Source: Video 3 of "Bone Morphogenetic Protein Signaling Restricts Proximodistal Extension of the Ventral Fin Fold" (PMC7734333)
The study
The authors block BMP signaling in zebrafish embryos, mainly with the chemical antagonist DMH1, and examine the growth of the ventral fin fold, an unpaired fin fold, and the behaviour of its cells.

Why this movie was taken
It is the drug-treated half of a pair; a separate movie shows a DMSO control. A living, anaesthetised Tg(-3.5ubb:Cerulean-gmnn-2A-mCherry-cdt1) (Dual FUCCI) embryo in 2 µM DMH1 was filmed by confocal microscopy from 48 to 60 hpf, one image every 15 min or so; the printed clock runs from 0 to about 11 h 46 min. Single panel. Magenta (mCherry) marks cells in G1; cyan (Cerulean) marks cells in S, G2 or M. The paper says the fold contains mostly epithelial cells, plus highly mobile cells (clodronate-sensitive) and highly arborized cells (phenylthiourea-sensitive melanophores), both excluded from its analysis. Axes are not labelled in the frames. Scale bar 30 µm.

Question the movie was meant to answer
How do cell-cycle state, division and position of cells in the fin fold behave over these 12 h under DMH1?

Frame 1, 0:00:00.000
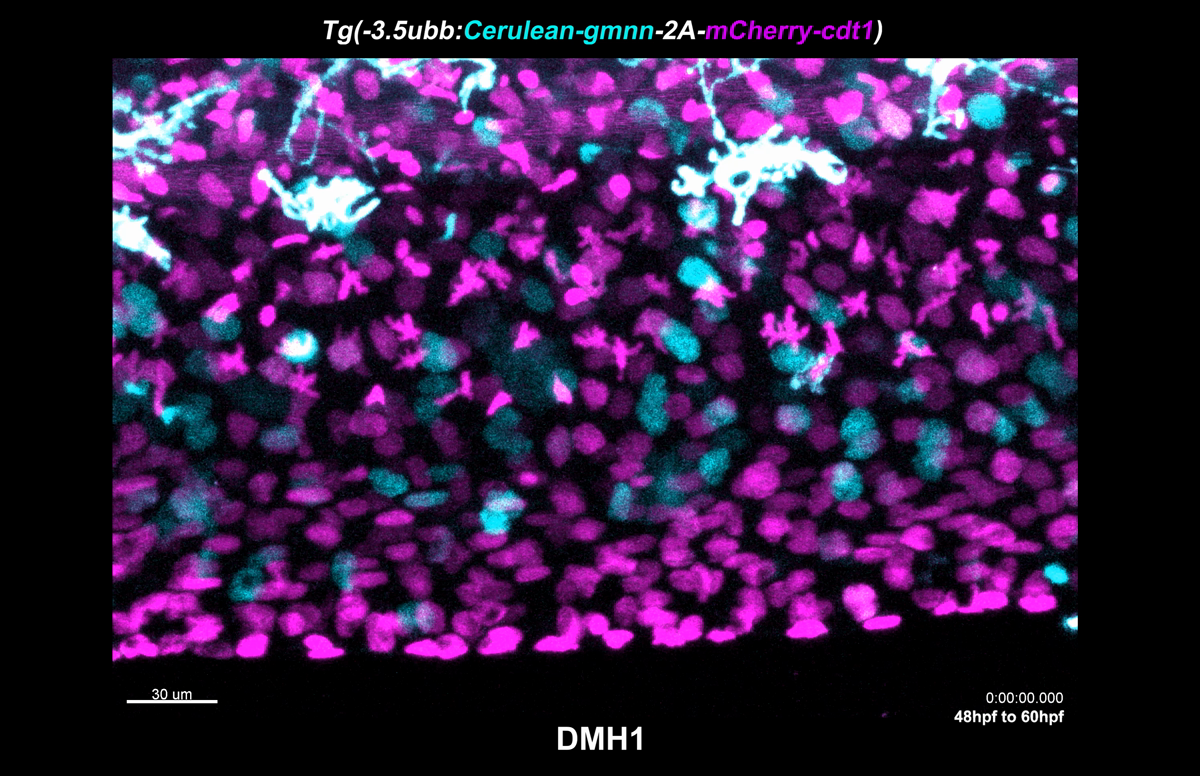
The ventral fin fold is a thin, unpaired outgrowth of the embryo, built by folding a bilayered epidermis, so each face has basal cells under an outer periderm (PMC4302845). It can enlarge as its cells divide, change shape or rearrange, and BMP signaling may influence any of these. DMH1 blocks type I BMP receptors, so the movie can test whether cells still cycle, divide and shift position under inhibition.

The reporter works by timed destruction: Cdt1 is degraded when S phase begins, and geminin is degraded late in mitosis, so mCherry-Cdt1 marks G1 nuclei and Cerulean-geminin marks S/G2/M.

At 48 hpf most epithelial nuclei are in G1, but the fold still holds a scattered cycling population. Geminin-positive nuclei lie from the trunk side out to the zone just inside the margin and are nearly absent from the outermost fifth, where crowded nuclei end in a row of flattened, strongly Cdt1-positive ones. Nuclei carrying both signals may be entering S phase, or may be two overlapping cells.

Small, branched Cdt1-positive cells among the rounder nuclei may be fin mesenchyme, which already populates the fold by 48 hpf (PMC12425304), or the clodronate-sensitive mobile cells. The large arborized cells near the trunk match melanophores; they saturate both channels, so their cycle state is unreadable. This frame sets a baseline, and cannot by itself show a drug effect.

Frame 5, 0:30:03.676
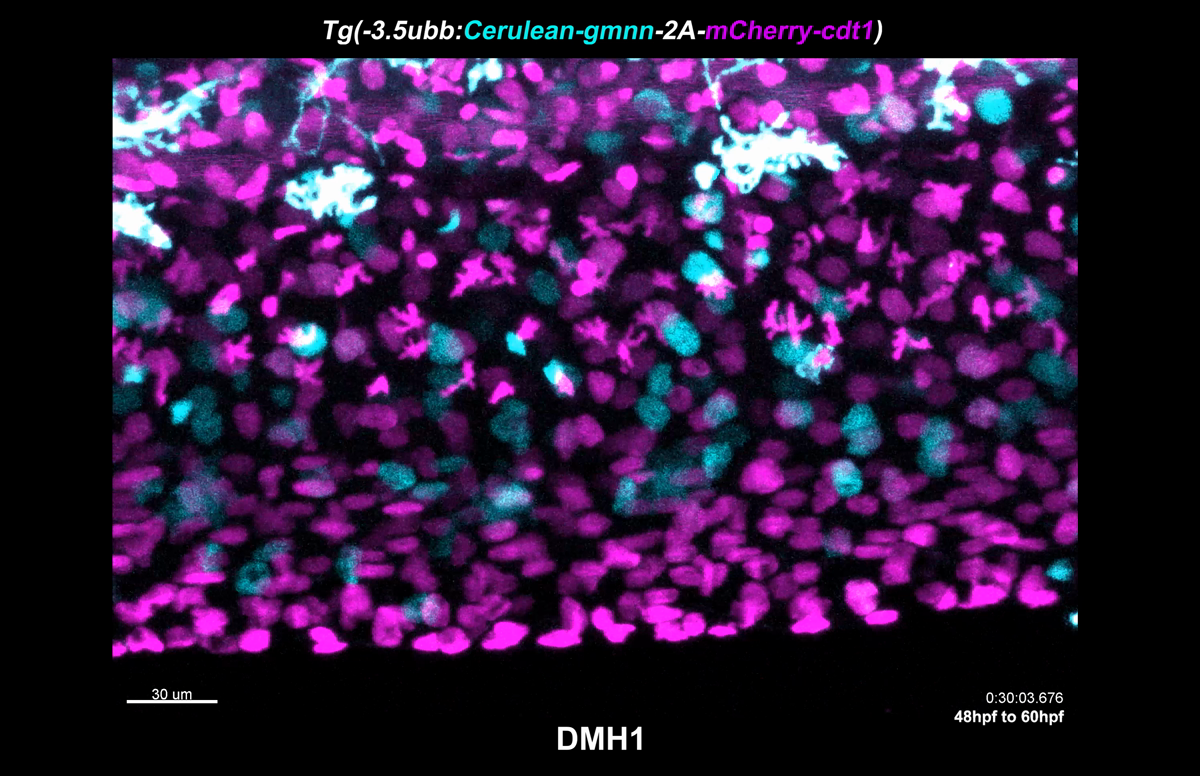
Epithelial cells in the fold pass through mitosis during this half hour, so DMH1 has not simply stopped the cycle. Two broad, faint clouds of geminin reporter, present at the start, are gone. Such spreading fits a cell whose nuclear envelope has broken down, releasing nuclear geminin into the cytoplasm. By 0:15 one cloud gives way to two small, dim geminin-positive nuclei about 15 µm apart. The other, in the middle of the fold, draws together into two spots by 0:15, which are compact and bright by 0:30. They lie against Cdt1-positive cells, but arising within the cloud makes them probable daughters. Below the melanophore, a third haze also sharpens into a bright pair by 0:15. One bright nucleus nearer the margin dims within a single 15 min interval, too quick to be a drift in expression, perhaps as it enters mitosis.

The margin row stays Cdt1-positive and in place. Beside the trunk, melanophores retract arms and become more compact. The branched Cdt1-positive cells remodel slightly but barely travel, which favours fin mesenchyme or resident cells over patrolling ones.

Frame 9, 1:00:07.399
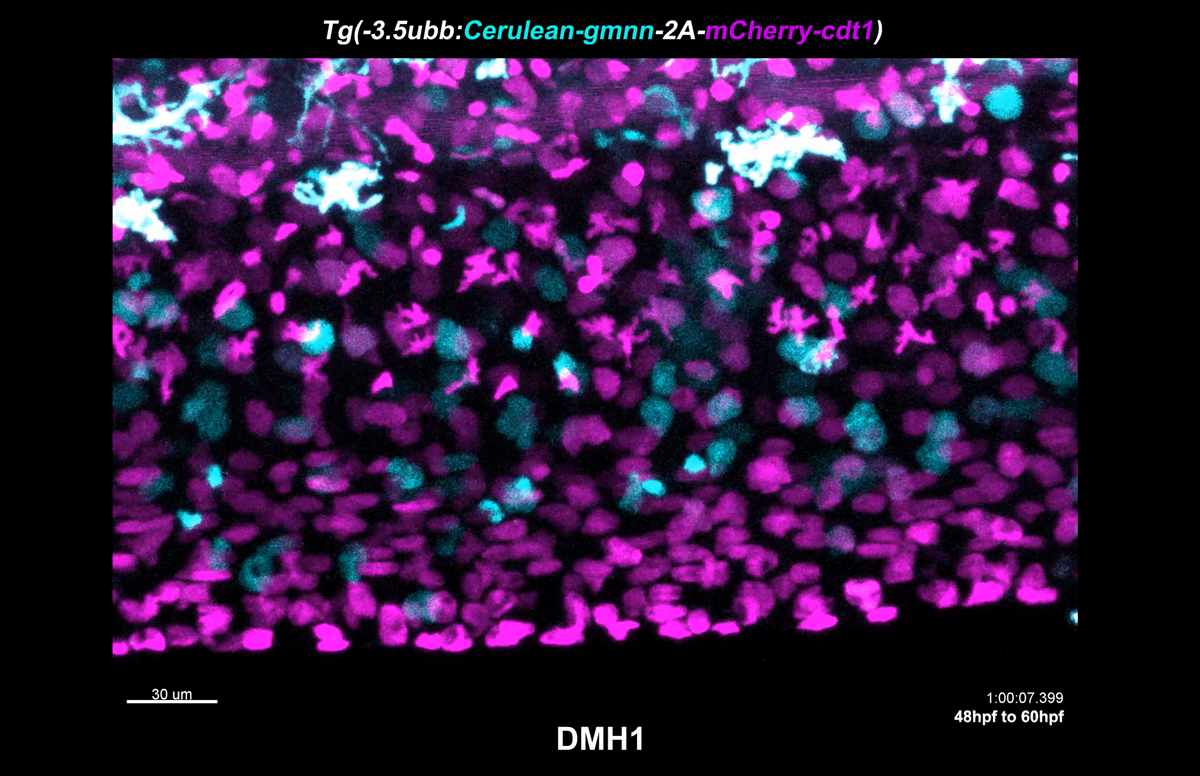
The epithelium now shows the stages of mitosis in sequence, so its cells can both enter and complete nuclear division under DMH1. Two neighbouring bright geminin-positive nuclei in the upper-middle fold stay compact for the first 15 min. By the next image they have become broad, faint clouds, as expected when nuclear envelopes break down and the reporter floods the cytoplasm. Another nucleus, nearer the margin, has already dispersed by 0:45.

Other cells in that outer zone do the reverse. Two clouds present at 0:30, and the nucleus that dimmed at 0:15, each give way to a separated pair of small, bright geminin-positive bodies, one pair by 0:45 and two by 1:00. These are probably daughters, with the remaining reporter concentrated in small re-forming nuclei. The dim pair seen earlier fades over this half hour, fitting geminin's destruction at mitotic exit.

The mid-fold pair against Cdt1-positive cells is still bright at 1:00, so daughters can carry geminin for at least 30 to 45 min before losing it. Divisions remain inside the fold; the margin row stays Cdt1-positive. Without the control, their rate cannot be judged.

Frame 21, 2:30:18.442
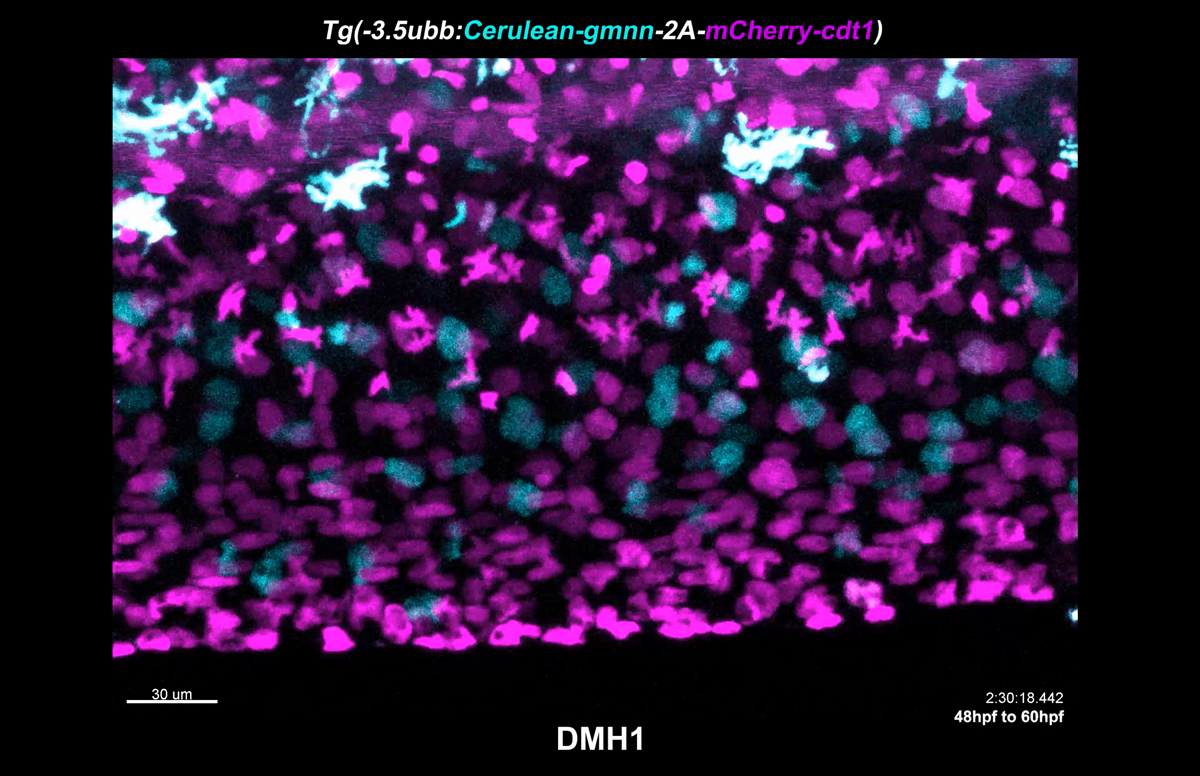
Epithelial cells keep completing mitosis under DMH1, and several can now be timed. The neighbouring geminin clouds in the upper-middle fold persist until 1:30. The one nearer the trunk resolves into two separated compact bodies by 1:45, the other by 2:00. A third bright nucleus farther along the mid-fold disperses by 1:15 and returns as a bright pair at 2:15. A fourth cloud, nearer the margin, yields a short-lived pair at 1:45. Reporter dispersal therefore lasts roughly 45 to 60 min. The upper-middle daughters are bright by 2:15 and dimmer by 2:30, probably because the reporter first concentrates in re-forming nuclei, then is degraded by APC/C as G1 begins. The mid-fold pair from 0:30 fades by about 1:45, so clearance after division takes over an hour.

Beside the trunk, a geminin-positive nucleus has dispersed by 1:45, and two small bodies lie near its site at 2:30. A brighter neighbour abruptly disperses by 2:00, probably entering mitosis.

Many other geminin-positive nuclei barely change, fitting a longer S/G2. The margin row remains Cdt1-positive, with no clear shift of the fold edge.

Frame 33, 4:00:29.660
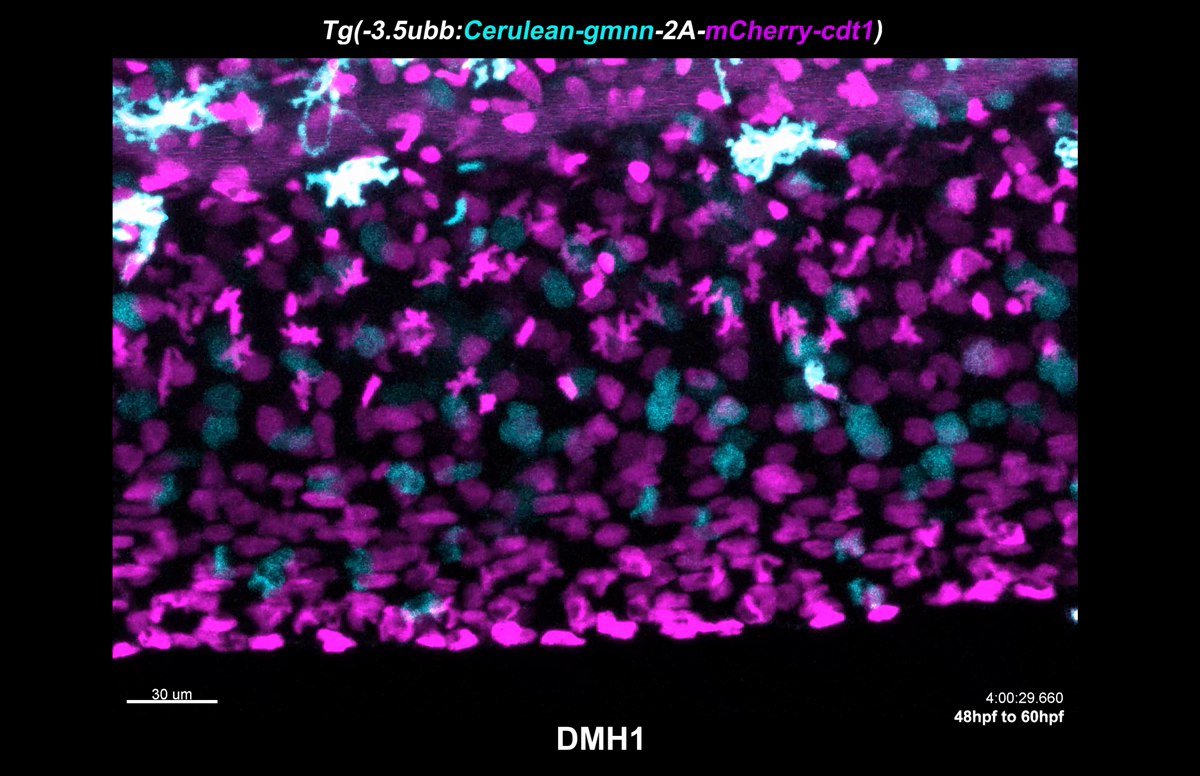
Epithelial cells are leaving and entering mitosis in the same stretch under DMH1, so the fold keeps a cycling pool. The daughters from the earlier upper-middle and mid-fold divisions lose about half their geminin by 2:45-3:00 and are near background by about 3:30, as expected once APC/C destroys geminin and G1 begins. Beside the trunk, the cell that dispersed by 2:00 returns as two bright bodies at 2:45. New cells then commit: a geminin-rich nucleus below the melanophore, a large one in the middle of the fold and a third nearer the margin stay compact until 3:45, and all three disperse by 4:00, fitting envelope breakdown.

Just inside the margin, a nucleus carrying both signals loses about two-thirds of its Cdt1 signal between 2:30 and 4:00 while geminin holds or rises. It is probably entering S phase, so commitment reaches close to the edge.

One Cdt1-positive cell stretches into a long, thin form at 2:45, shifts by 3:00 and has left that site by 3:15, matching the mobile class, while branched neighbours stay put. Near the trunk, a small cell loses Cdt1 by 2:45, keeps geminin and creeps marginward. The doubly bright body stays bright as it changes shape, so it is probably a phagocyte or pigment cell. The margin row holds its position.

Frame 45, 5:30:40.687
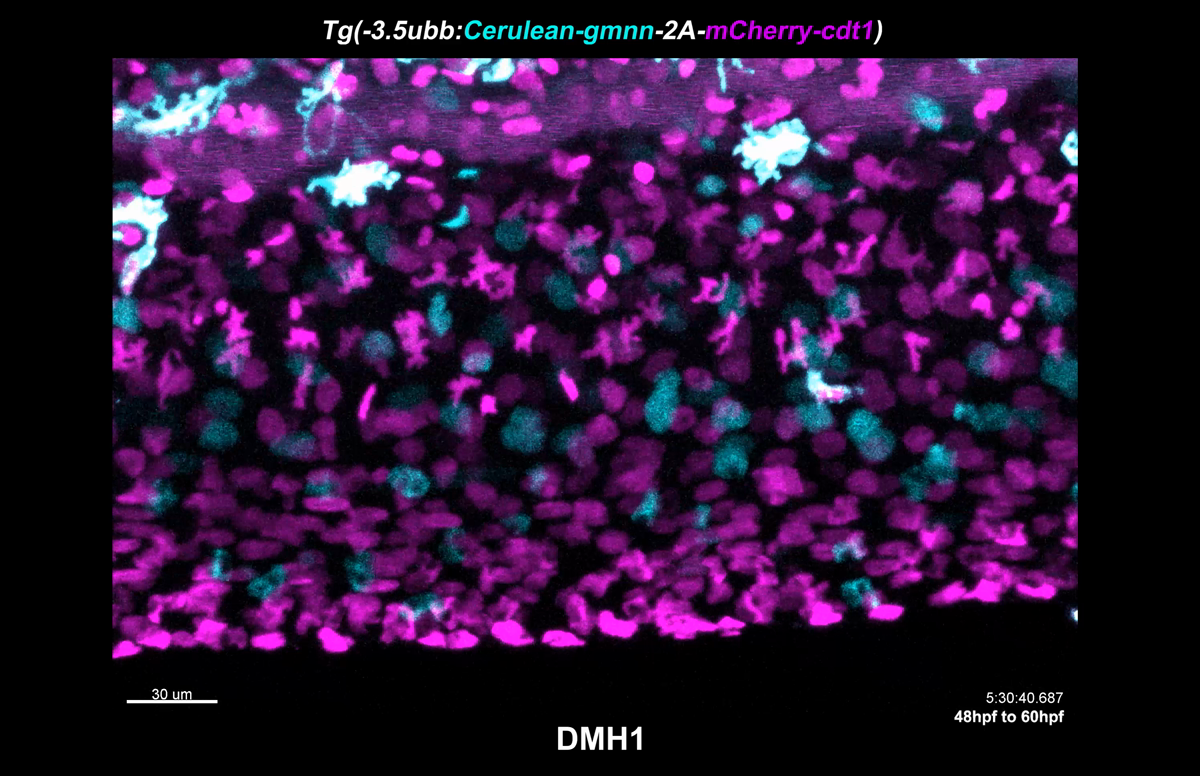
Under DMH1, the three cells that entered mitosis by 4:00 now appear to finish it. Below the melanophore and nearer the margin, the dispersed geminin reporter gives way at 4:45 to two small, compact bodies each; the mid-fold cloud resolves into its pair by 5:00. The 45 to 60 min dispersal repeats the earlier timing, so mitotic duration looks consistent. By 5:30 the outer pair has lost roughly half its signal while the pair below the melanophore is brighter, probably because APC/C clears geminin at slightly different times.

Another geminin-positive nucleus, on the trunk side of the margin zone, contracts at 4:15 and disperses by 4:30. Bright bodies near its site at 5:15-5:30 are probably daughters. An elongated nucleus in the outer fold then loses its compact signal by 5:30, so entry continues.

Cells also refill the cycling pool: one mid-fold nucleus carrying both reporters becomes mostly geminin-positive by 4:30 without moving, as expected when Cdt1 is degraded at S-phase entry. The small geminin-positive mobile cell stretches into a rod and glides about 25 µm marginward, passing the new mid-fold daughters. The persistently double-bright body extends arms, supporting a phagocyte or pigment cell. The margin row remains Cdt1-positive and in place.

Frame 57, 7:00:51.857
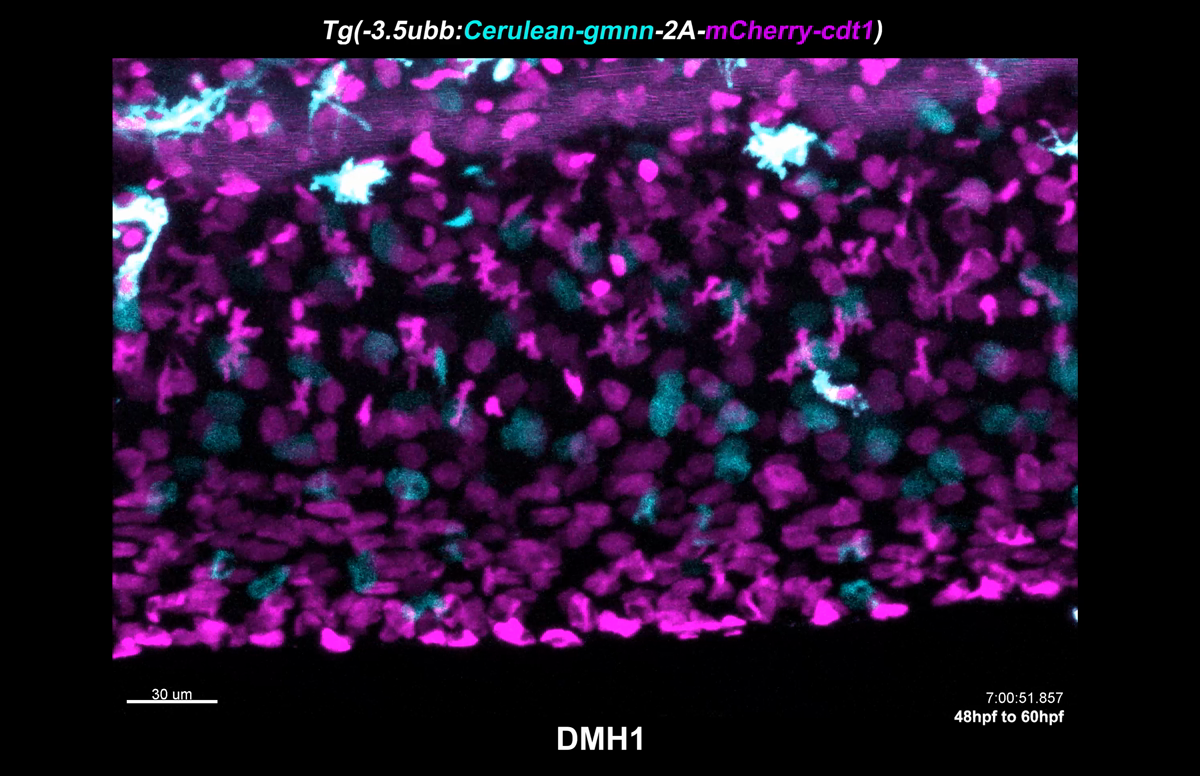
Epithelial cells continue to exit and enter mitosis under DMH1. The upper pair of compact geminin-positive bodies, below the melanophore, dims stepwise and nears background by 6:15-6:30, roughly 90 min or more after it appeared. That supports their being daughters, with APC/C clearing geminin as G1 begins. The elongated outer-fold cell that dispersed at 5:30 stays a faint cloud through 6:00, then leaves a small compact body at 6:15 that fades by about 7:00; a sister is not visible, so this is a probable division. A mid-fold nucleus near the doubly bright body keeps strong geminin signal until 6:30, then loses it by 6:45, too abruptly for ordinary drift. It probably entered mitosis; an overlapping geminin-positive nucleus remains beside it.

A strongly Cdt1-positive cell appears with curved arms between epithelial nuclei at 6:15 and stretched forms appear nearby at 6:30 and 6:45. By 7:00 that site is clear, consistent with patrolling macrophages, though 15 min gaps prevent certain tracking. The geminin-positive rod keeps gliding, another 18 µm marginward. The doubly bright body turns speckled around a Cdt1-positive core, which fits engulfed material or pigment granules.

Most other geminin-positive nuclei persist, fitting long S/G2. The margin row remains Cdt1-positive and in place, so these divisions bring no visible advance of the edge.

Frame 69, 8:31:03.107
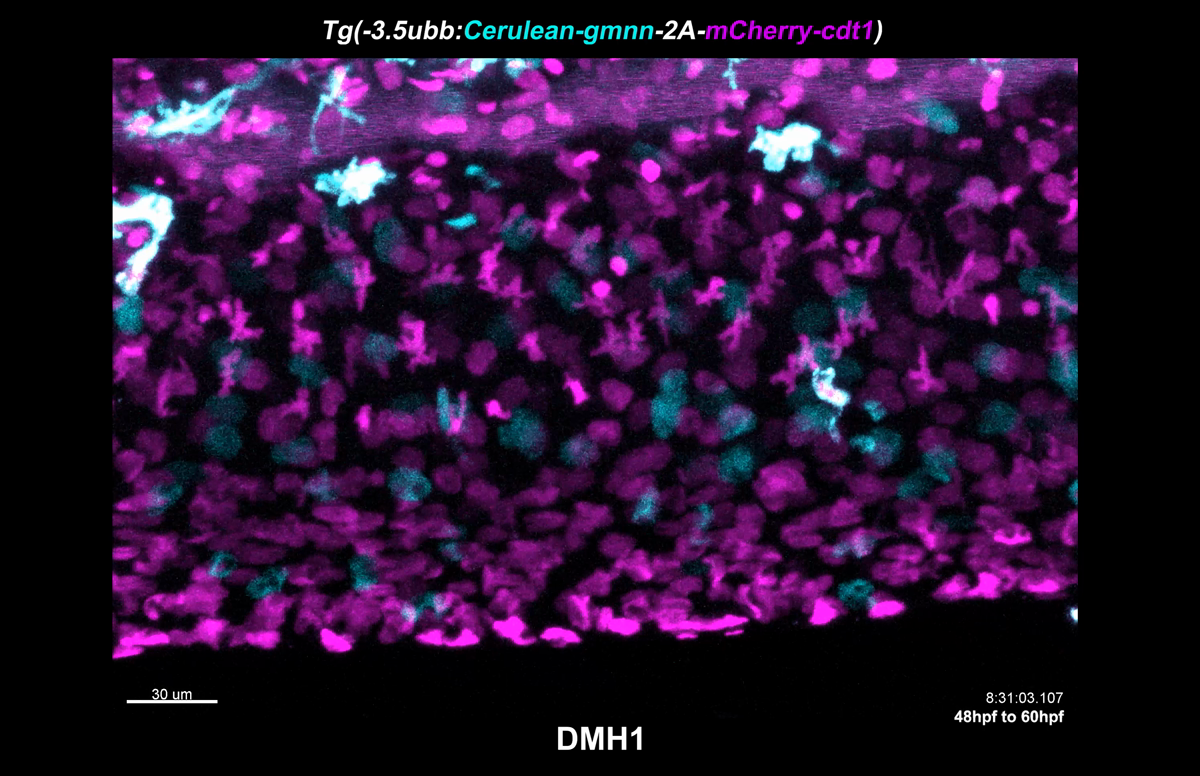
Epithelial cells enter or leave mitosis less often here than in earlier intervals. Most geminin-positive nuclei keep their signal and place under DMH1, consistent with long S/G2, though a short lull in one field does not show a drug effect.

One possible division completes. Two small geminin-bright bodies emerge near the doubly bright cell at 7:45, an hour after a nucleus there lost its signal. That delay matches earlier mitoses, so they may be its daughters. Because the doubly bright cell is itself contracting and extending a tail toward the margin, shed or extended material remains possible. Toward the outer fold, the dimmer of two touching geminin-positive nuclei disperses between 8:00 and 8:15 and stays faint at 8:31, probably entering mitosis.

Non-epithelial cells move most. The slender geminin-positive cell glides another 15 µm marginward, about 10 µm per hour, coming alongside a thin Cdt1-positive cell by 8:00. Its steady travel from near the trunk and its lasting signal argue against a new daughter and suggest a mobile cell in S/G2. By the trunk, a bright, compact Cdt1-positive cell appears at 7:30 and has left that site by 7:45, fitting macrophage-like movement. The margin row stays Cdt1-positive and does not advance.

